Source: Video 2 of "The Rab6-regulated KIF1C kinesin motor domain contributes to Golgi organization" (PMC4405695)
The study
The authors study KIF1C, a kinesin-3 family microtubule motor, and Rab6A, a small GTPase found on Golgi membranes and on Golgi-derived transport vesicles. They use purified proteins and cultured mammalian cells to ask how the two are related and what KIF1C does in membrane traffic.

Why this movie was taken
It compares living Vero cells treated with siRNA against KIF1C (left panel, labelled "-KIF1C") or control siRNA (right panel, labelled "Control"). siRNA treatment lasted 72 h in total; cells expressed GFP-Rab6A for the final 36 h. The single grey-scale channel is GFP-Rab6A: the large bright mass near the centre is the Golgi, and smaller punctate structures are vesicles. Epi-fluorescence microscopy, 100x oil objective, stage at 37°C. The movie has 71 frames covering 142 s, about 2 s per frame, played about 14 times faster than real time. No clock is printed. Scale bar 10 µm.

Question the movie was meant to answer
How do Rab6A-labelled vesicles behave over time in cells treated with KIF1C siRNA compared with control cells, and is there any difference?

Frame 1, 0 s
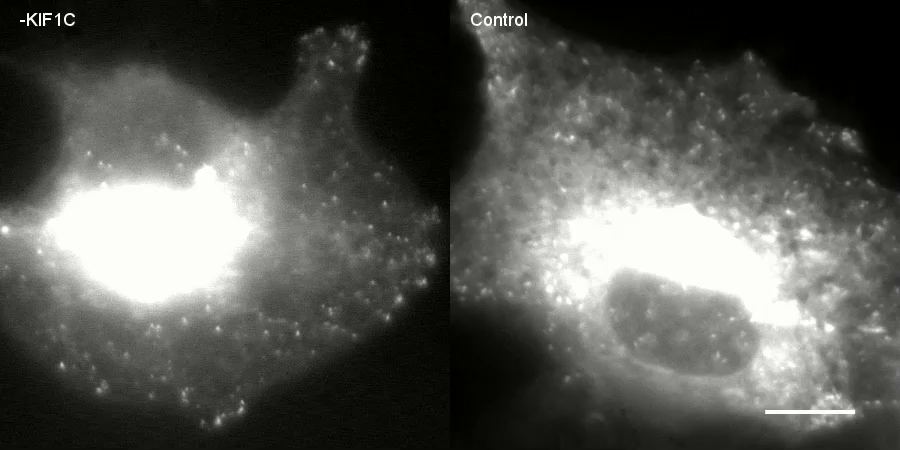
Both Vero cells are running the Golgi export pathway, in which GFP-Rab6A marks the Golgi and the carriers that leave it. Rab6A in its GTP-bound form sits on these membranes and recruits effectors, including motors. In other mammalian cells, Rab6 vesicles ride kinesins along microtubules, whose plus ends mostly point outward, then dock and fuse at the plasma membrane; dynein can pull them back. Removing KIF1C tests how much of this movement depends on that one kinesin-3, since other kinesins might compensate.

At this starting moment both cells hold a large juxtanuclear Golgi pool, and in the control it caps the dark oval nucleus. Signal saturation hides whether either Golgi is intact or fragmented. The control cell carries many vesicles, crowded around the Golgi and spread through the cytoplasm to the margin. The KIF1C-siRNA cell has fewer, well-separated vesicles, sparse near the Golgi and gathered at the cell edge and protrusion tips. Carriers have therefore reached the periphery despite the siRNA, either by residual KIF1C, by another motor or before depletion was complete. The sparseness could reflect reduced budding or transport, but also cell-to-cell differences in expression, shape or focus. A single frame cannot report motility, so the coming frames must show which vesicles run, pause or stay put.

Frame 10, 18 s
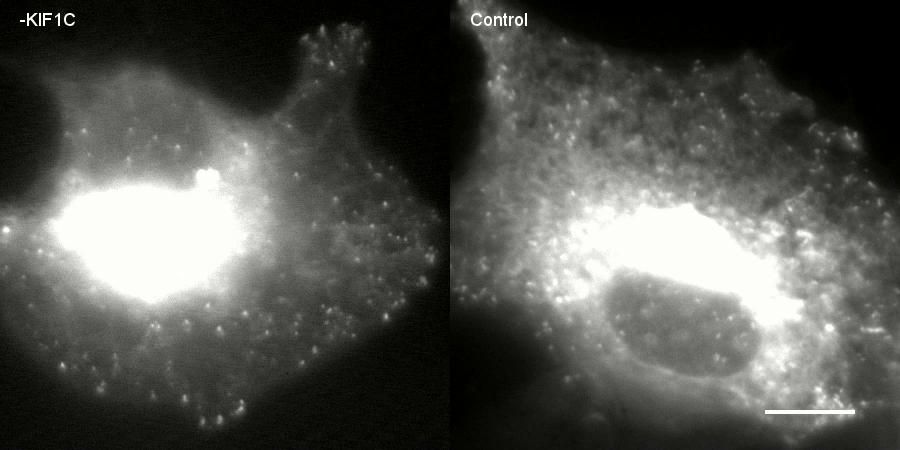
The KIF1C-siRNA cell still sends some Rab6A carriers on straight, directed runs, so depletion has not abolished motor-driven transport. Between 2 and 12 s a short rod-shaped carrier crosses over or under the nucleus along one line, covering about 4.4 µm away from the Golgi at roughly 0.4 µm/s, which fits a microtubule run better than diffusion. Residual KIF1C or another kinesin could drive it; in HeLa cells, Rab6 vesicles kept moving toward microtubule plus ends even after KIF5B, KIF1B and KIF1C were depleted together (PMC7710357). A second vesicle beside the nucleus shifts about 2.5 µm from 8 to 14 s. At the margin and protrusion tip, roughly three-fifths of the vesicles hold their places, as expected if they are tethered or waiting to fuse.

The control shows the same mixture. One carrier between its Golgi and margin moves outward at about 0.5 µm/s from 10 to 16 s, while its marginal clusters and many vesicles over or under its nucleus persist, so stationary carriers alone are not a KIF1C phenotype. The vesicle pattern beside its Golgi changes and the lobe at the nuclear edge becomes less compact, probably through membrane remodelling and carrier traffic. This interval shows no secure difference in speed or direction between the cells.

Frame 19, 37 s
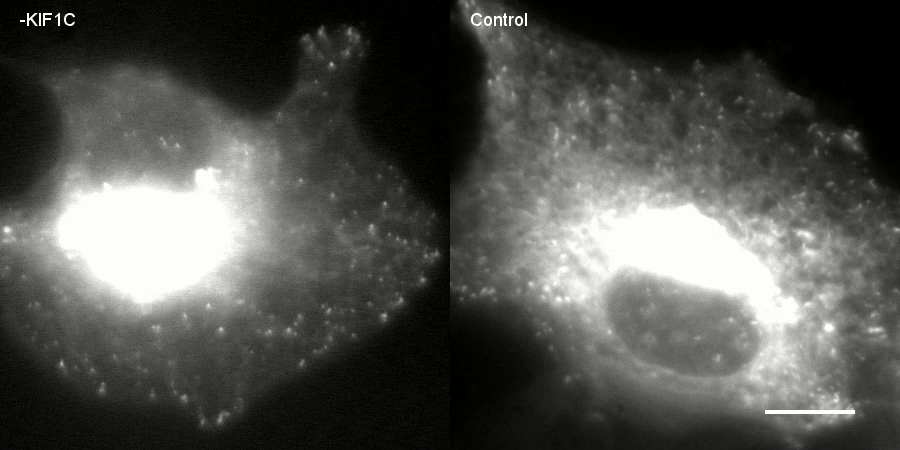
The control cell carries one elongated Rab6A carrier through a run that changes direction, so motor-driven transport is now clear in this cell too. From 22 to 28 s a rod 1–2 µm long travels from near the margin toward the Golgi; from 30 s it turns and moves away again, reaching the edge of the imaged area by about 36 s. Its speed is about 0.3–0.7 µm/s, and its shape lasts through many successive images, so it is a tubular carrier rather than motion smear alone. The inward leg fits dynein and the outward leg a kinesin, but no motor is labelled and microtubule polarity is not shown. Nearby, a bright round structure and an elongated one hold their places, so running and parked carriers coexist.

The KIF1C-siRNA cell also makes a long movement. The vesicle that had shifted beside its nucleus now travels about 5 µm outward between 22 and 34 s, averaging 0.4 µm/s, so directed transport at a similar pace survives depletion. Most of its margin vesicles stay put, but those in the protrusion tip reshuffle around one stable bright vesicle. A small spot becomes distinct at its Golgi edge, so membrane exchange probably continues. The fading haze around the control Golgi fits bleaching or slight defocus, and does not establish Golgi emptying.

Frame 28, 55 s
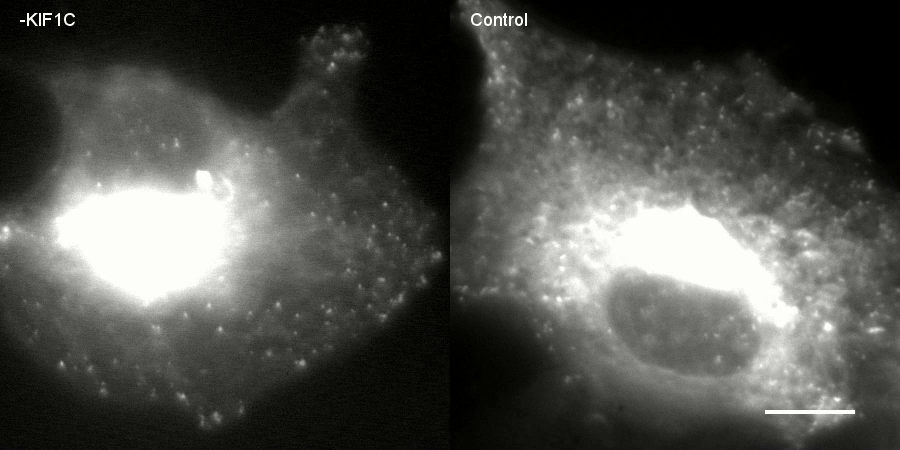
The Golgi region of the KIF1C-siRNA cell draws out Rab6A-positive membrane and appears to let a piece of it go, so low KIF1C has not stopped tubule formation. The compact body at the Golgi's nuclear-side edge extends short processes from about 37 s. By 45–47 s a branched piece 1–2 µm long lies visibly apart from it. This piece curls and rounds up by 53 s, then stretches into a curved tubule about 3 µm across at 55 s. Scission and pulling by another motor or residual KIF1C would explain this, although a thin or out-of-focus connection cannot be excluded. Only about half to three-fifths of the vesicles at the margin and protrusion tip hold their places, while vesicles over the nucleus keep changing.

In the control, the Golgi lobe beside the nucleus also reshapes. The elongated carrier that ran outward stays at the edge of the imaged area until about 45 s, stretching briefly at 43 s, and is then gone, by leaving the field, fusing or changing focus. The round and elongated structures remain parked. Both cells therefore make elongated carriers, and neither clearly makes more of them here.

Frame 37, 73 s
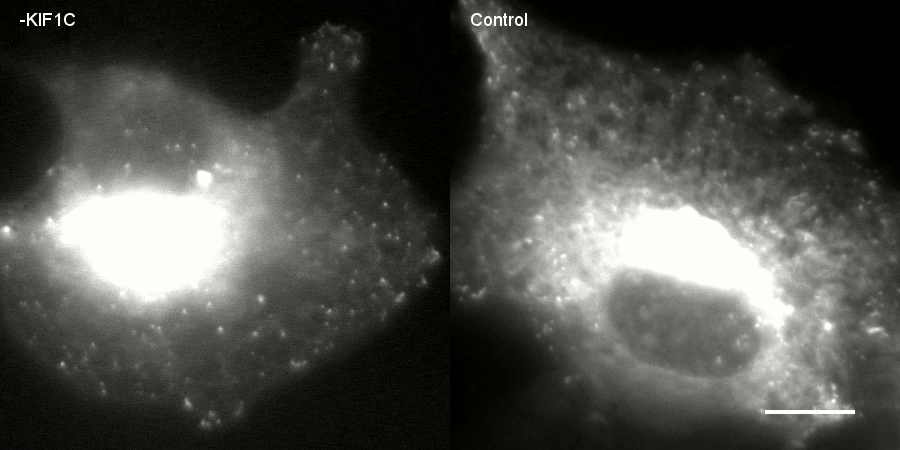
The KIF1C-siRNA cell's Golgi now releases a carrier that can be followed. A short spike rises from its nuclear-side edge at 69 s; by 71 s a discrete vesicle lies just beyond it, and by 73 s the vesicle is about 2.9 µm from the start, an average of 0.7 µm/s. Budding from a pulled-out membrane followed by a microtubule run is the likely explanation, driven by residual KIF1C or another motor, though a vesicle emerging from the Golgi's glare without budding there would look similar. At the far end of the same Golgi a small bright body also becomes distinct by 71 s. The curved tubule present at 55 s is lost by 57 s, leaving only a faint patch, which fits retraction, scission followed by departure, or movement out of focus. The compact body beside it stays put, and a small vesicle lingers nearby from about 61 s; I cannot trace it to the tubule.

Further out, this cell's margin vesicles mostly persist, whereas about half of those in the protrusion tip change places. In the control, the crowded vesicle pattern around the Golgi keeps changing while the round and elongated structures remain parked. Both cells mix mobile and stationary carriers, so there is no sign that export has stopped without KIF1C.

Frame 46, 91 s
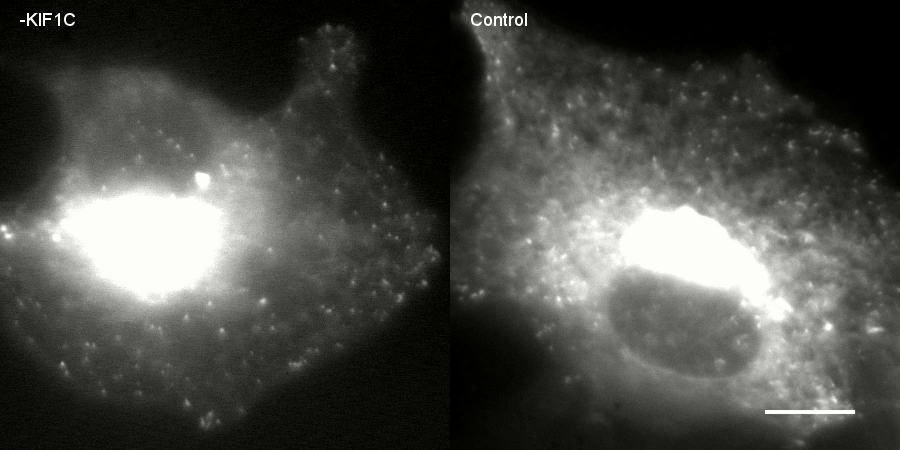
The KIF1C-siRNA cell's Golgi sheds, or uncovers, a second Rab6A-positive body. At the Golgi end farthest from the compact spot, a bright body about 1 µm across becomes distinct at 75–77 s and lies apart from the main mass by about 81 s, next to smaller vesicles that shift around it. Membrane scission fits this, but the shrinking glare of a bleaching Golgi would also help to reveal it. The vesicle that left the nuclear-side edge at 69 s pauses about 4 µm out by 75–77 s. At 83–89 s what is probably the same vesicle moves back toward the Golgi, covering about 3 µm in 4 s. Out-and-back movement of this kind fits opposing kinesin and dynein on one carrier and shows that directed runs occur after KIF1C depletion. The compact spot stays, now without an obvious tubule.

The control Golgi keeps reshaping the lobe that extends past the nuclear edge. This lobe is broadly joined to the main Golgi at 73 s, becomes more distinctly set off around 81 s, and is smaller with a narrower connection by 85–91 s, through membrane return, carrier export or a tilt out of focus. A vesicle over its nucleus lingers and briefly elongates at 75–77 s, and the round and elongated structures further out have still not moved.

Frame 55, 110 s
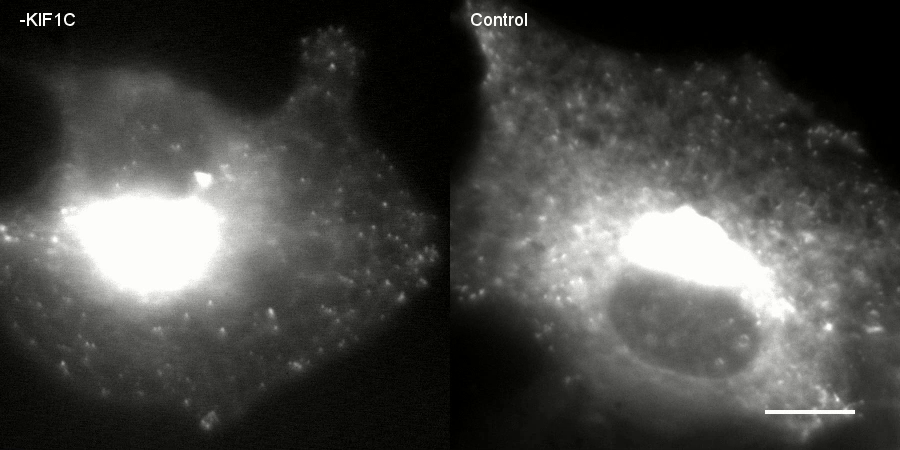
The control Golgi is still remodelling its lobe at the nuclear edge, and the narrowing at 91 s did not lead to separation. The lobe rejoins the main mass more broadly and stretches into a tapered extension by 101–105 s, then looks looser and dimmer at 110 s. This favours reversible membrane reshaping over fission, although carrier export or a focus change could add to the final dimming. The round and elongated structures remain parked, while the finer vesicle pattern around the Golgi keeps changing.

In the KIF1C-siRNA cell, one bright vesicle between Golgi and margin creeps about 1.5 µm outward over 19 s. That averages below 0.1 µm/s, far slower than the 1.2–1.7 µm/s of Rab6 vesicle runs in HeLa cells (PMC7710357), so it could be diffusing, moving intermittently or riding a shifting structure. At 110 s a short Rab6A-labelled streak appears nearer the margin, probably a fast or tubular carrier, so such streaks are not limited to the control. Vesicles over the nucleus rearrange, but the compact Golgi-side spot and about two-thirds of the protrusion-tip vesicles hold their places. Slow and probably faster movement thus both survive depletion; single vesicles cannot show that KIF1C sets the speed.

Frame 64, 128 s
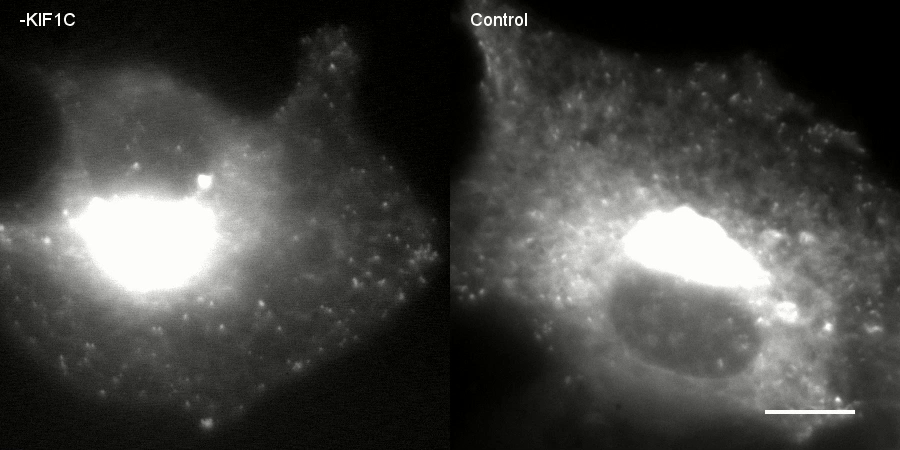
The control Golgi now appears to cut its extended lobe down to a separate Rab6A-positive body. The distal end condenses by 114 s, the bridge to the main Golgi thins through 118 s, and by 122–128 s a body about 2 µm across sits alone beside the nucleus. It is larger than the surrounding vesicles, so it is probably a Golgi fragment or large carrier, although a thin or out-of-focus connection may remain. My preference at 110 s for reversible reshaping over fission is therefore weakened. From 124 s a small carrier further out moves toward the margin at about 0.4 µm/s.

The KIF1C-siRNA cell makes a faster outward run. Between 114 and 120 s a vesicle between Golgi and margin moves about 4.8 µm toward the margin, roughly 0.8 µm/s, then parks, so neither directed movement nor stopping near the edge needs full KIF1C levels. Near its path, an elongated body about 2 µm long takes shape where the streak appeared at 110 s, and it stays. The bright vesicle that crept outward steps back about 1.5 µm toward the Golgi, mostly by 116 s, which fits diffusion or back-and-forth motor activity better than sustained outward transport. Vesicles over the nucleus relocate, while the Golgi-side spot and most marginal vesicles stay put.

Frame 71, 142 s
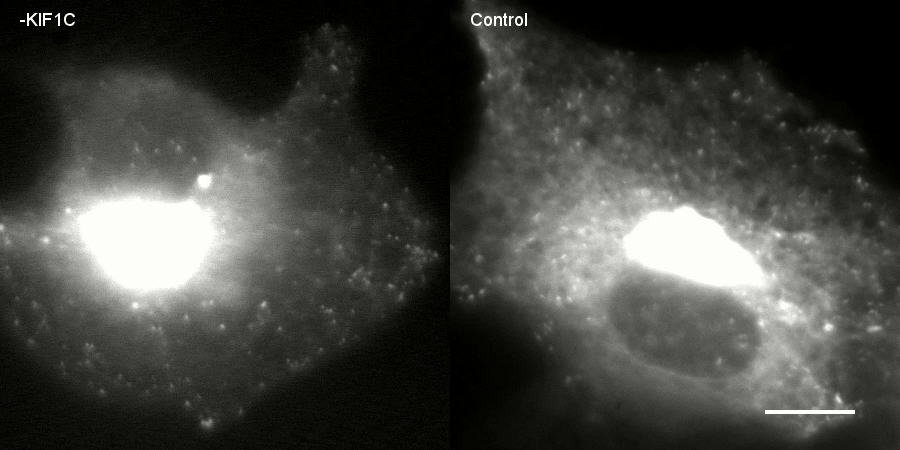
The control cell loosens the Rab6A-positive body that stood apart from its Golgi at 128 s. The body divides into two dimmer parts through 130–138 s, and by 142 s a loose patch 2–3 µm across remains in the same place beside the nucleus. It could be fragmenting into carriers, fusing with other membrane or tilting out of focus, and nothing here separates these. The round and elongated structures stay parked.

In the KIF1C-siRNA cell, a vesicle appears at the Golgi edge away from the nucleus at 134 s and can be followed image by image. It moves about 2.5 µm along that edge in 4 s, with a fastest step near 0.9 µm/s, which is plausible for a motor, then slows almost to a stop. Its origin in the Golgi remains unproven. Over the nucleus, another vesicle travels about 2.6 µm away from the Golgi between 132 and 136 s at 0.6 µm/s. Most margin vesicles persist, while those in the protrusion tip keep changing places.

Overall, KIF1C depletion leaves directed carrier runs, pauses and reversals intact. The control has more carriers, but carriers that can be followed move at similar speeds in both cells, so this pair gives no evidence for a KIF1C-dependent difference in motility.

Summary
In these cells GFP-Rab6A labels the Golgi and carriers that bud from it, ride microtubule motors and wait at the periphery to fuse. Both cells mixed running, pausing and parked carriers throughout. In the control, one elongated carrier ran toward the Golgi from 22 s, turned at about 30 s and moved out again until about 36 s, while two larger structures never moved. The control's Golgi lobe beside the nucleus narrowed by 91 s, broadened again by 105 s, appeared to separate by 122–128 s and had loosened into a patch by 142 s, though focus may contribute.

The KIF1C-siRNA cell also moved carriers in directed runs: about 4.4 µm across the nuclear region at 2–12 s, about 5 µm outward at 22–34 s, and 4.8 µm toward the margin at 114–120 s. Its Golgi region drew out a tubular piece that lay apart by 45–47 s, released a vesicle at 69–73 s that went out and probably came back, and showed a separate body at its far end from 75–81 s. The saturated Golgi area shrank in both cells, which fits bleaching and need not mean Golgi emptying.

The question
The movie shows no clear difference in how the vesicles move. Carriers that can be followed run at about 0.3–0.7 µm/s in the control and about 0.4–0.8 µm/s in the depleted cell, with pauses and reversals in both. Roughly half of the vesicles stay in place over 20 s in either cell. The visible difference is number: the depleted cell has fewer, better-separated vesicles from 0 s to 142 s, about 0.10 against 0.14 bright puncta per µm² at the start. That could reflect reduced carrier production, different expression or cell-to-cell variation. With one cell per condition, crowding in the control and 2 s sampling that misses fast runs, a modest change in speed or run number could be hidden. Persistent runs agree with HeLa work, where KIF5B and KIF13B drive most Rab6 vesicle transport and restoring KIF1B plus KIF1C did not rescue it (PMC7710357). Residual KIF1C is also possible, because depletion is not measured here.

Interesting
1. Carriers collect at the depleted cell's protrusion tip and margin, but the gathering outlasts its members. A few vesicles stay for the whole movie, whereas most in the protrusion tip have changed places by the end. Arrival, fusion and local movement could balance there; in other cells, Rab6 carriers dock through ELKS (PMC5474736). The turnover is clear, but its cause is a guess. TIRF imaging of a secreted cargo with an ELKS marker would separate docking from fusion.

2. The compact body beside the depleted cell's Golgi looks like a bump at 0 s and a separate spot from 73 s to 142 s, and it was next to the piece drawn out at 45–55 s. It could be a Golgi fragment or an endosome, newly separated or merely revealed as glare fades. I am moderately sure it is a distinct body at the end. Confocal imaging with Golgi and endosome markers, plus bleaching recovery, would test its identity and connection.

3. Carriers in both cells reverse: the control's elongated carrier at about 30 s and probably the depleted cell's vesicle between 69 and 89 s. Opposing motors on one carrier are the likely cause, with the motors unidentified. Faster imaging with labelled microtubules and acute dynein or kinesin inhibition would test it, and could also ask whether the control lobe's narrowing and rejoining has the same origin.

